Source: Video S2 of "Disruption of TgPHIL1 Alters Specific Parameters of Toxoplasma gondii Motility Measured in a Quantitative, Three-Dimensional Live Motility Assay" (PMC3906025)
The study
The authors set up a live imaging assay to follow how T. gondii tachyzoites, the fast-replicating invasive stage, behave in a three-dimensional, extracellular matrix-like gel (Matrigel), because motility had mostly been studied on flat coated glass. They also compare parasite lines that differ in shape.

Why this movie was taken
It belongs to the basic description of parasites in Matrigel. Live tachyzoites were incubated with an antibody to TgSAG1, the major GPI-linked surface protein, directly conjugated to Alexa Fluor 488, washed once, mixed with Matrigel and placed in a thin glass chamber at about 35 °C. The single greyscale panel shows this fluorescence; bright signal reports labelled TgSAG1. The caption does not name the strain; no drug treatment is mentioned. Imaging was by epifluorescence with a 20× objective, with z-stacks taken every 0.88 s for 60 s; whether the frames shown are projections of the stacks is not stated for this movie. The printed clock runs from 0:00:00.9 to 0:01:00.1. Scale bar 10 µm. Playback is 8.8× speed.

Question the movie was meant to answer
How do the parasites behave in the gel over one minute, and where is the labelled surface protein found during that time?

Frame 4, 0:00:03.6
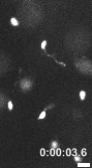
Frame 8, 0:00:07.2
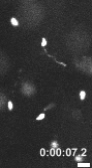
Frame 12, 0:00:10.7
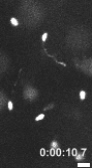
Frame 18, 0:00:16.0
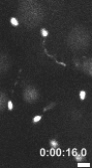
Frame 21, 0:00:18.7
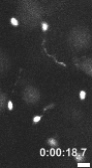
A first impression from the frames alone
The waist shifts rearward along the body while staying roughly in place in the gel, then disappears as the cell stalls. Seen: a notch sets off a small front lobe at frame 6. By frames 12-14 the body has two lobes with the notch near the middle, although the front has advanced. By frame 16 the notch is gone and the cell is plump and nearly stopped. By eye the notch moves less than the front does. Established: a ring-like attachment zone that pinches moving tachyzoites was later described in Matrigel. Inference: the body may be threading through a fixed ring, and losing the ring near mid-body could end productive traction. This goes beyond the notes, which did not test whether the waist stays fixed in the gel. A curved cell rolling could mimic it.

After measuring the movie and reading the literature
A faint pinch, perhaps fixed in the gel
One moving Toxoplasma cell shows, in a handful of frames, a very shallow pinch that seems to stay at one place in the gel while the cell slides forward, as expected from a gripping ring published by the same laboratory in 2022; the cell does not stall when the pinch fades but first makes its largest step of that approach.

Tachyzoites in Matrigel advance in bursts. The first reader saw a waist on the lower central cell that stayed put in the gel, slid rearward along the body and vanished as the cell stalled.

First the limits. This is one passage by one of three moving cells, and pixels of about 0.8 µm are coarse for a cell about 10 px long. Two-sided notches turn up in seven of 37 target frames, but two of these (34, 37), and two of four in the upper mover (48, 52), occur when the cell is nearly still. Their depths, 0.10-0.20 px, equal or exceed that of frame 14, the frame on which the long comparison rests. Frame 12 lies about 1.4 px off the supposed fixed position and frames 8-11 do not follow it. Simulated waistless cells also place tiny notches at nearly constant pixel corners.

What stands is narrower. At frames 6 and 7 the notch is 0.25-0.26 px deep on both flanks, against at most 0.093 px in 204 measurements of stationary cells. Simulated crescents without a waist indent one side but never both beyond 0.053 px, in 320 trials. The mid-point at frames 5, 6, 7 and 14 moves by at most about 0.4 px, while the tip advances about 2.8 px between frames 6 and 14. The fraction at frame 14, 0.57, fits a fixed ring and not a waist carried with the body. I put a gel-fixed constriction at about 60%. Ring shape, adhesion and force are untested. The upper cell offers only a partial likeness, and its fast steps are not specific to it: it moves as fast at frames 20-21 with no comparable waist found. The other movies cannot test outlines.

The link to stalling fails on timing. The cell nearly pauses in frames 8-11, before the notch goes, and takes its largest step, 1.42 px, just after frame 14. It slows by about frames 17-18, when a ring left in place would lie at 0.81-0.86 of body length (inferred).

The source paper uses the movie to show TgSAG1 trails, and no waist is described in the text passages and Figures 1-3, S1 and S8 examined. The same laboratory's 2022 paper already reports stationary constrictions, stalls within them, faster movement past mid-body, and anti-TgSAG1 swept back into trails (PMC9839348). Nothing is left as new beyond a possible low-resolution earlier example.

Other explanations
1. Irregular outline from undersampling, saturation and codec, about 25%. For: two-sided notches of 0.10-0.20 px in nearly still movers (frames 34, 37, 48, 52); one-sided notches to 0.30 px in a stationary cell; pixel-corner bias. Against: frames 6-7 reach 0.25-0.26 px, above all of these.
2. Curved cell rolling, about 10%. For: fitted bend changes sign across frames 5-16, forward-moving hollow in frames 1-3; RH cells are crescents. Against: 320 simulated crescents of increasing bend give one-sided notches up to 0.94 px but two-sided never above 0.053 px. Full 3D rotation was not simulated.
3. Two successive waists (frames 12-13), or a waist moving with the body, about 5% as the full account. Frame 12 alone fits; frame 14 does not in simulation. Two at once occurred in 14% of published cases.
4. Passive squeezing through a gel pore: inseparable here, included in the 60% for a gel-fixed constriction; the 2022 force maps favour active pulling.

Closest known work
PMC9839348 (eLife 2022; passages opened), in Matrigel: constrictions form at the front and remain stationary relative to the matrix as the parasite moves through; all wild-type parasites analysed (n=99) formed at least one per body length; passage 6.8±5.2 s (1.6-56.2 s), the longer ones due to a stall; faster movement after mid-body; 27% had no later constriction in the recording; anti-TgSAG1 swept rearward and shed. Same: apparent gel-fixed waist and the type of label. Differs: here one cell, shallow, at the sampling limit, with no force or 3D data. What is left as new: nothing beyond a possible earlier glimpse in a 2014 movie. It cites Munera Lopez et al. 2022 for constrictions in Matrigel and older reports of stationary constrictions in ookinetes (seen only as cited). PMC6893294 (not opened; abstract): constriction at the junction during host cell entry.

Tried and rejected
Minimum of total width along the long axis: too coarse. Linear-interpolated contours: vertices snapped to whole pixels, so repeated with cubic upsampling. Parametric fit with a free waist: unstable, its fitted waist positions disagree with the contour positions in many frames and are not used; its waistless fits seed the simulations. One-sided depth alone: rejected, 0.30 px in a stationary cell. An earlier statement that the upper mover's fastest steps follow its notch was wrong: steps of 1.80 and 2.32 px at frames 10-11 are matched or exceeded by 2.35 and 2.75 px at frames 20-21, where no comparable waist was found. Bottom mover: contour tracking failed in 9 of 13 frames. Target centroid jumps after about frame 38 (merge with the bottom cell) were ignored.

